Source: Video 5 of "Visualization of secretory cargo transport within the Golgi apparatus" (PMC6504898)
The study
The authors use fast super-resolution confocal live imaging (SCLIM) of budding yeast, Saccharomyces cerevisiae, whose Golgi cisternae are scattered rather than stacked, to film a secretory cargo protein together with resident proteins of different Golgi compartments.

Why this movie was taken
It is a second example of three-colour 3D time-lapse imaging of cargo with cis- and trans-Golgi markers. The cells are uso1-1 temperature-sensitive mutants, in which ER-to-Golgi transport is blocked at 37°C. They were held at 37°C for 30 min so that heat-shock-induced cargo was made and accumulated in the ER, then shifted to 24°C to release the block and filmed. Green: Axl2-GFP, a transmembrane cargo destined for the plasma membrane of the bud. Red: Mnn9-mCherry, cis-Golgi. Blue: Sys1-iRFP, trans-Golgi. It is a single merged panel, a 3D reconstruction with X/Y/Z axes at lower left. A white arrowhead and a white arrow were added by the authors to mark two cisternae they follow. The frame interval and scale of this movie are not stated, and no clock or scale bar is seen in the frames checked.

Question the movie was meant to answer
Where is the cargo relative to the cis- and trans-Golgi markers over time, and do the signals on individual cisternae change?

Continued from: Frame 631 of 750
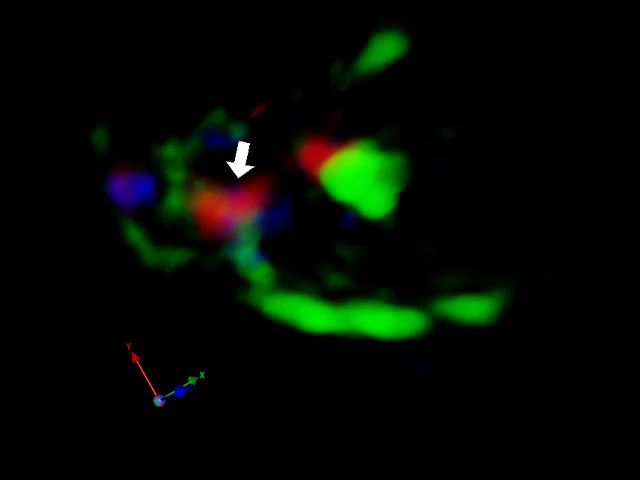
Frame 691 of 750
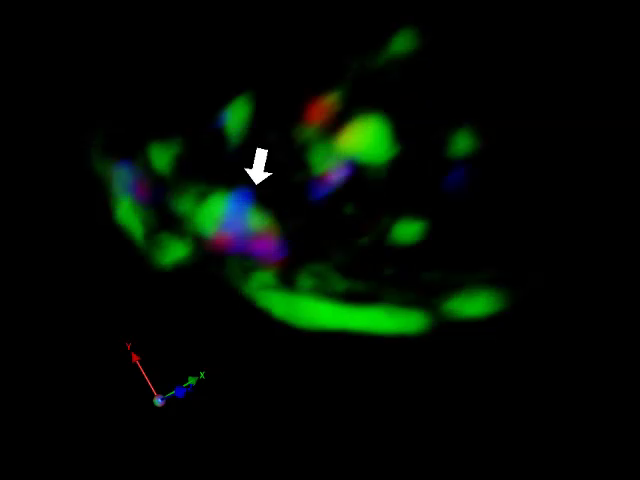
The arrow-marked cisterna has moved well into its cis-to-trans transition with cargo aboard, though it has not finished. Sys1 and Axl2 first rose together and abruptly, each reaching more than three times its previous level in the Mnn9 membrane, so that all three overlapped through the centre. Sys1 then came to dominate the middle and the tip, while Mnn9 dropped back to the margin nearest the ER-like sheet, still mixed with Sys1. That partly passes the test I set, because docking alone would add Sys1 without reducing Mnn9, although Mnn9 is also weakening elsewhere in the cell. COPI recycling probably removes Mnn9. The Sys1-bearing Axl2 column beside it vanished as Sys1 and cargo jumped here, so fusion with that membrane may well have contributed.

Axl2 overlaps Sys1 in the core but is strongest on two flanks, so cargo seems zoned, as in the first cisterna. The larger flank adjoins the ER-like network and may partly be ER. The lost column leaves a gap to the sheet, so that cargo is not simply sheet overlap.

Near the shrunken large Axl2 mass, one Mnn9 cisterna has mostly separated, carrying a little Axl2, and a Sys1–Mnn9 body now abuts the mass, possibly another transitional cisterna.

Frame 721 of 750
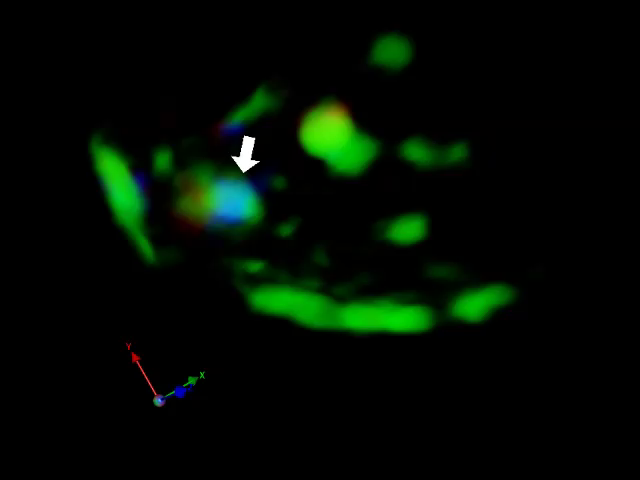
The arrow-marked cisterna has now essentially completed its cis-to-trans switch with cargo inside. Mnn9 has gone from its body, including the margin where it lingered with Sys1, and Axl2 now overlaps Sys1 through most of the rounded core, with some extending past one edge. The flank zoning I described was therefore temporary: cargo has spread into the trans membrane or been repacked there. As in the first cisterna, residents changed while cargo stayed, which supports maturation, although contact with neighbours means some fusion cannot be excluded. Mnn9 is now dim across the whole cell, perhaps partly from bleaching, so its loss is less secure here than in the first cisterna. It is still detectable next door and at the large Axl2 mass, so bleaching alone would not clear this body.

A dim lobe with Mnn9 and Axl2 still adjoins the side toward the cell end. It could be a leftover cis domain, or a separate cis cisterna that had docked earlier.

The Sys1–Mnn9 body at the large Axl2 mass is no longer there, so its fate is unresolved. Mnn9 now overlaps one lobe of that mass, strongest at its edge, so part of it may be a cargo-filled cis cisterna. The ER-like sheet remains loaded, though slightly thinner and more uneven.

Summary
Yeast Golgi cisternae are dispersed. Restoring Uso1 function lets COPII vesicles deliver Axl2 again, and cisternae can then exchange cis residents for trans ones around that cargo. At frame 1, much Axl2 lay in an ER-like sheet, and the arrowhead-marked cisterna was rich in Mnn9 with Axl2 on one side. Its cargo patch shifted without a steady rise. Sys1 appeared at its edge (121), was weaker but spread through it (151), and strengthened (181). Cis and trans residents were mixed by 211; by 241 Mnn9 was almost gone and by 271 undetectable, while Axl2 remained.

The arrow-marked cisterna was nearly cargo-free at 271, overlapped Axl2 facing the sheet by 301, and rested on the sheet at 421. Turning the view (437–541), probably at one moment, supported real contact, and hiding Mnn9 showed that it had masked cargo inside. By 601 it had left with some cargo and carried a Sys1 zone linked to the older trans membrane. Sys1 and Axl2 jumped together by 661, and by 721 its main body held both without Mnn9. The sheet stayed loaded, so export was incomplete. The 750 frames appear to hold only 18 time points, with playback pauses, and the interval is unstated, so frame numbers give order only.

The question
Partly, with good support in one cisterna and moderate support in a second. Axl2 first overlaps Mnn9 in a restricted zone, often facing probable ER, and later overlaps Sys1. Resident signals do change: the arrowhead-marked cisterna is cis at 1–91, cis with weak but growing Sys1 at 121–181, mixed at 211 and trans with cargo at 241–271; the arrow-marked one is cis at 271–557, mixed at 601–691 and trans with cargo at 721. This favours maturation with cargo aboard over cargo hopping between fixed compartments. In other yeast cells, Mnn9 and Sys1 peaks on one cisterna are about 46 s apart (PMC5047698). For the second cisterna, the Sys1 bridge at 601, the joint jump at 661, the adjoining Mnn9–Axl2 lobe at 721 and a cell-wide fall in Mnn9 leave fusion, separation or some bleaching possible. Visible cargo fluctuated, is partly hidden by bright Mnn9, and is not an absolute amount; export to the plasma membrane was not seen.

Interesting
1. Cis cisternae may load by transient ER contact. The arrow-marked cisterna sat on the sheet, then left with cargo (421–601); at 31 another contact showed little filling. In other yeast work, early Golgi membranes briefly approach and touch ER exit sites, a "hug-and-kiss" (PMC10950332). Confidence is moderate. An ER marker, a COPII marker and photoactivated Axl2 would test whether contact delivers cargo and whether exit sites decide which contacts load.

2. Axl2 occupies zones within cisternae, opposite a Sys1-only side at 451–467, yet spreads through the Sys1 core by 721. Cargo may be segregated and then repacked as membranes mature. Confidence is moderate for zoning, low for its function. Compare Axl2 with soluble cargo and with Axl2 of altered transmembrane length, and add clathrin or AP-1 markers.

3. Large, rounded Axl2 bodies can lack clear Golgi markers (421–467), although Mnn9 overlaps such a body at 91 and 721. They could be swollen ER, cargo-filled intermediates or late compartments lacking Sys1. Confidence in their identity is low. ER, Sec7 and endosome markers, or correlative electron microscopy, would identify them; unshifted and wild-type cells would show whether the block causes them.

